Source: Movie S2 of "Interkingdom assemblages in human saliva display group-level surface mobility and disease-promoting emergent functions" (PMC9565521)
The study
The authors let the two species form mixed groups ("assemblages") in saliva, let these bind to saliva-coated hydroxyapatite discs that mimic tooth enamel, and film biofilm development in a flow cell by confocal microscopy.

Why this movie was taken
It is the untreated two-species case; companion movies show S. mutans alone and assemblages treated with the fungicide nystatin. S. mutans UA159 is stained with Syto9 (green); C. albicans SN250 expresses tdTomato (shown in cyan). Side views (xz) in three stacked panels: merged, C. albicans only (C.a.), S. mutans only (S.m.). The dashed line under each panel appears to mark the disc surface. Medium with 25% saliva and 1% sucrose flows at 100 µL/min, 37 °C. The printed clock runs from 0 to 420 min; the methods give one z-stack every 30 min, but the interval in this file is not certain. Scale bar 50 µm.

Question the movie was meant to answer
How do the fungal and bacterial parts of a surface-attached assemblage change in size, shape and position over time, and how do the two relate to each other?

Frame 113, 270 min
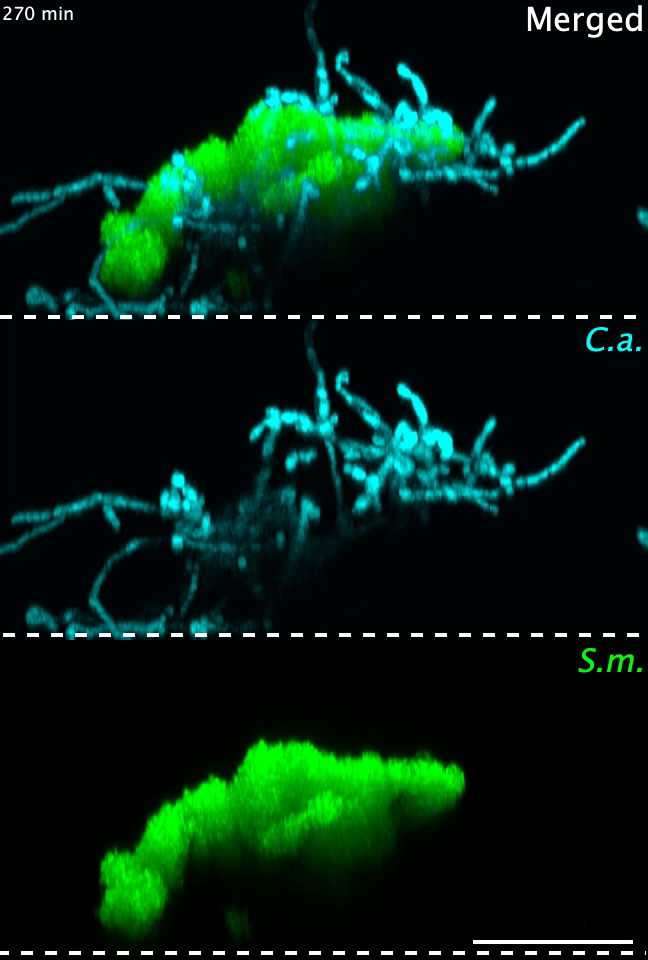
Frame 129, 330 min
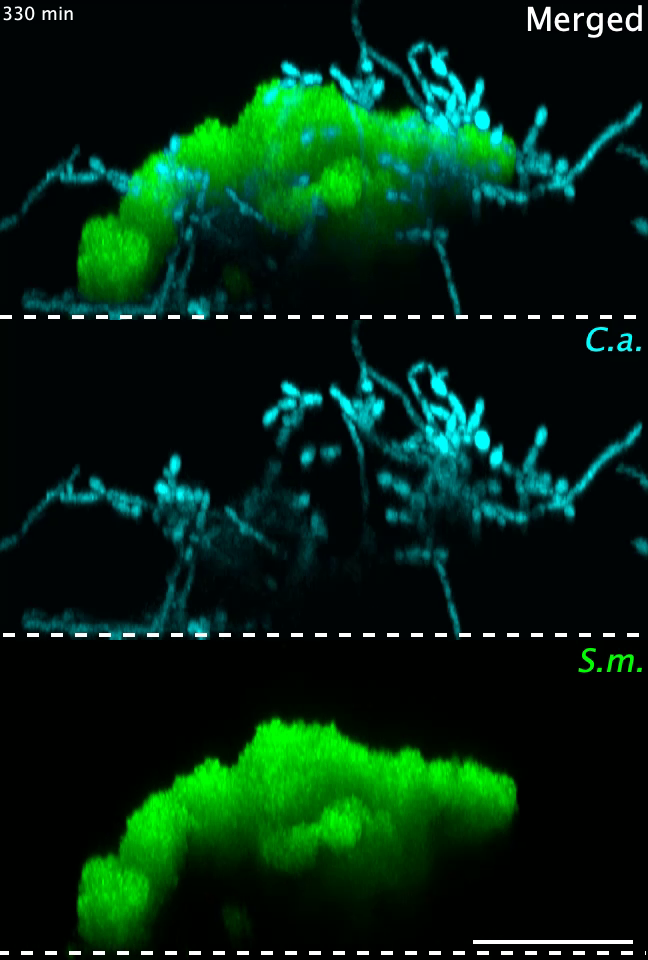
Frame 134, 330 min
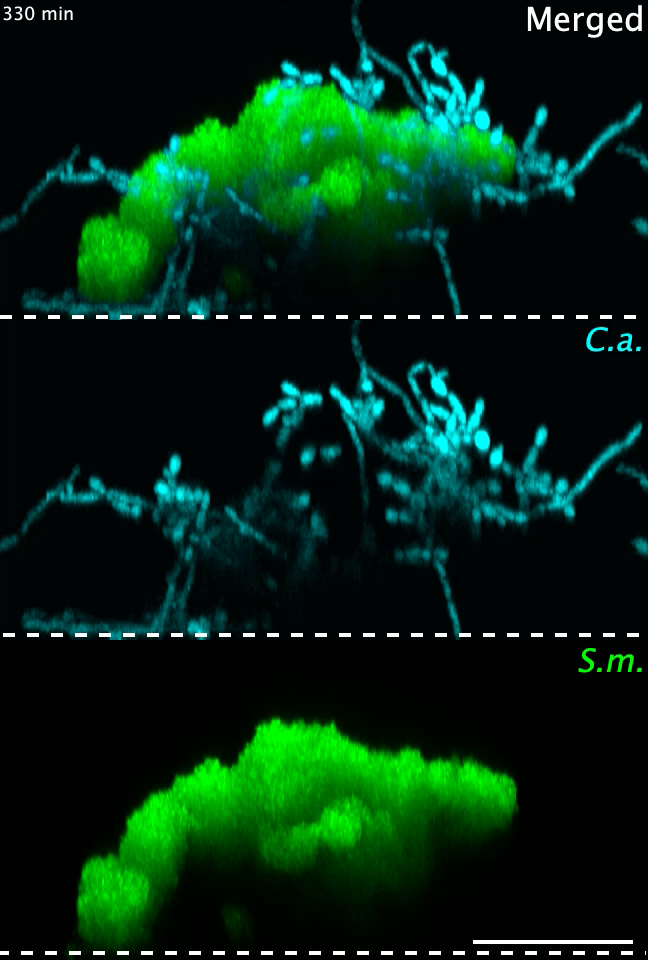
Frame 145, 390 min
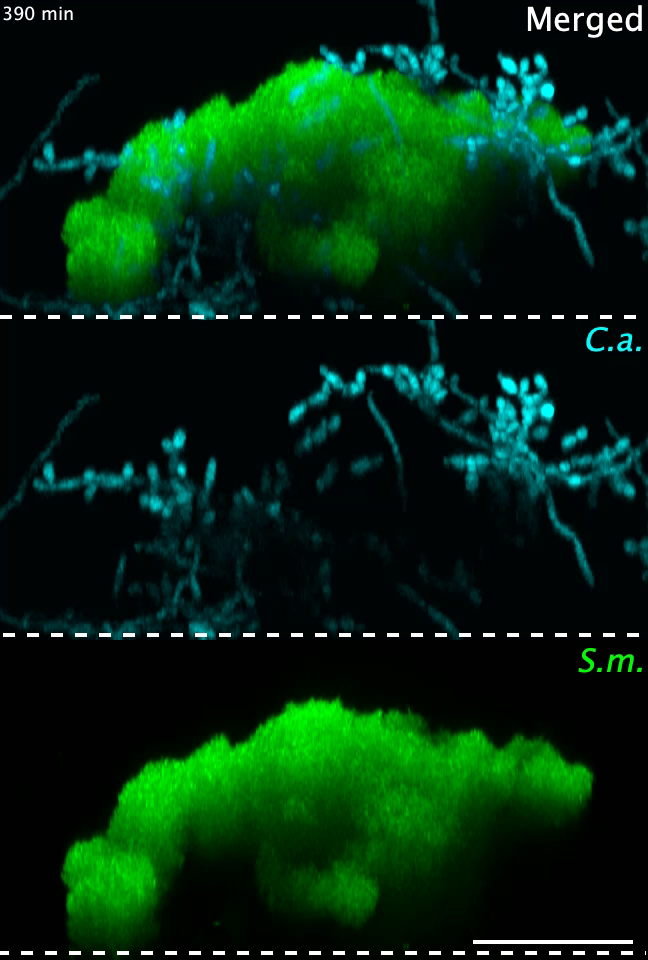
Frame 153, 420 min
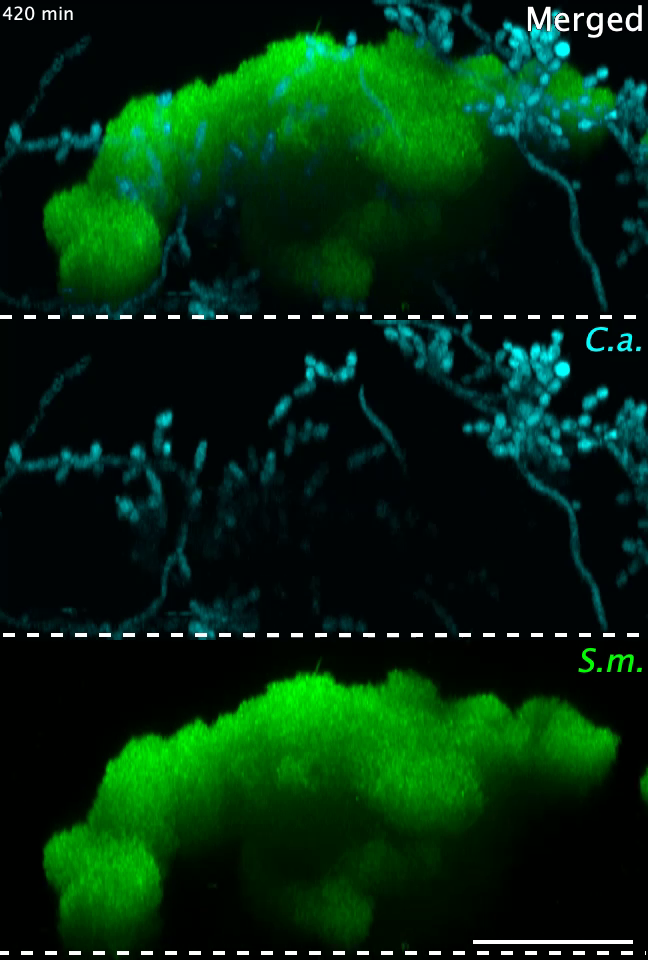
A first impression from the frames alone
The two halves of the fungal scaffold move apart while bacteria swell between them: bacteria may also move the fungus. Seen: from about 270 to 420 min the outer crown moves in the direction of the lean, and the side filament's budding cells move the opposite way. The fungal cells on top of the canopy move much less, and the fungus visible in the middle becomes a sparse chain. Inference: if the scaffold simply leaned or was dragged by flow, both flanks should move the same way. Divergence around a slow centre fits a growing bacterial core wedging the scaffold apart, so pushing may go both ways after the early fungus-driven lift. Hyphal elongation across the middle is an alternative, and shading hides the core.

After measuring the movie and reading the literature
Swelling bacteria may carry the fungus too
In one mixed clump of tooth-decay bacteria and Candida the fungal parts drift apart as the bacterial mass swells, and in one clump treated with a fungicide 7 of 12 tracked fungal points ride upward and outward with the growing bacteria, which suggests that the bacteria can also carry the fungus.

What is untested comes first. No movie blocks bacterial growth, no 3D data are available, and there is one assemblage per condition. The cause of the movement is therefore inferred.

The first reader saw the fungal scaffold pulled apart while bacteria swelled between its parts. The separation is real: 3 of 3 landmarks move apart between 270 and 420 min, the crown cell 36.5 µm along the lean, the canopy-top chain 13.8 µm, the side bud 3.8 µm the other way. Marks on the disc stay put and four window sizes agree. The description needs correcting. The left flank is the slow part, flanks move in opposite directions in only 3 of 8 steps, and between 270 and 390 min 55 automatic fungal points go right against 6 left. It is a stretch on top of forward and upward travel, and was already under way at 180-270 min.

Bacterial swelling fits the stretch. The bacterial mass widens at 0.18 per hour and the landmarks separate at 0.157. Fungal points move with the bacteria beside them (136 points, correlation 0.75, shuffle limit 0.43), but that holds whichever side pushes. One interval, 360-390 min, goes against the idea: bacteria widen and the fungus does not.

The nystatin movie is the more telling case, because filamentation is suppressed. Of 12 tracked fungal points, 7 rise by 4-18 µm; the 5 nearest the disc do not rise. All 7 risers keep their sideways place in the bacterial mass within 0.04 of its width, left ones moving left and right ones right. Their heights are less tidy: some gain on the bacterial top and some lose. Before 210 min the bacteria outgrew the fungus, and the total fungal footprint never widened. Several points share a hypha, so 7 overstates the independent evidence. Nystatin does not kill all fungus in intact assemblages (Fig. S8), so leftover fungal growth remains possible.

The source paper describes fungus carrying bacteria, tracks only the bacterial centroid, and calls the exact mechanism unknown. Its statement that bacterial growth does not explain mobility concerns travel of the whole assemblage and stands. Growing biofilms are known to deform soft surroundings (PMC7556879). What remains new is a fungal network as the thing being moved, which nine searches did not find. I judge it a new case of a known kind: 0.75 that bacteria carry raised fungal cells in the nystatin movie, 0.55 that swelling substantially stretches the untreated scaffold. The deciding test is to track fungal landmarks in the original 3D replicates, with bacterial growth halted after the lift.

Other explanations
1. Fungal growth and branching drive the stretch and bacteria follow (the paper's hitchhiking). For: untreated hyphae are growing; stretch already present at 180-270 min; co-motion is equally expected. Against: the crown loses ground to the bacterial front; S3 shows outward motion with filamentation suppressed. About 0.35 as sole cause in S2; very likely a contributor.
2. Flow drag or lean. For: net motion is rightward. Against: chain and crown differ by 23 µm in x travel at similar heights (67 and 59 µm at 270 min), and the left bacterial edge goes the other way. Flow direction in the images was not stated in the passages read. About 0.05 for the stretch.
3. Rotation or projection. Fig. 4A shows strong y motion. Not testable from xz views; about 0.15 as a major part.
4. Drift or identity switches: about 0.03 for the S2 separation.
5. Leftover fungal growth lifts cells in S3. For: Fig. S8 states that nystatin does not effectively kill fungus in intact assemblages, with about 1.7 log fewer CFU after 20 min, so some survive; S3 fungal area rises 409 -> 566 µm2 by 300 min (unfolding also counts). Against: 7 of 7 risers keep their x fraction. About 0.2.

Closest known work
Nearest opened: PMC7556879 (passages). Growing V. cholerae and P. aeruginosa biofilms build internal stress, deform soft gels and disrupt epithelia, adhesion passing on the force. Same principle. What is left as new: the moved object would be a fungal network inside the bacterial mass, in a pair described only as fungus carrying bacteria.
PMC9565521 (opened): same movies, fungus carries bacteria.
PMC9681999 (opened, a check, passages): time-lapse of the same pair; growth rates, no displacement of fungus in the passages found.
PMC9973264 (opened, a check, passages): end-point architecture.
Not opened: PMC6411370, PMC12106844 (bacterial colony expansion by growth forces), PMC5780524 (bacteria dispersing along fungal networks).
Nine searches gave no report of bacterial growth moving a fungal scaffold; they cover titles and abstracts of open papers only.

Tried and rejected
Stage drift. Slow centre with both flanks leaving it. Onset at 270 min. Buds along the left filament (ambiguous). Automatic tracks 'crown core', 'right cells' and 'side cluster' switched identity and were dropped; the side bud jumped at 390 min, was replaced by eye and confirmed by re-tracking. Bacterial width at 420 min corrected from 188 to about 180 µm. Early S3 tracks of 'bright cell' and 'left cell' switched identity at 270-300 min, so only 300-450 min is used. My earlier summary that S3 shows only about 2 µm of sideways separation rested on two neighbouring cells; more points show more. My earlier claim of constant height fractions in S3 held for one pair, not for all risers. The fungal void was not used as evidence.

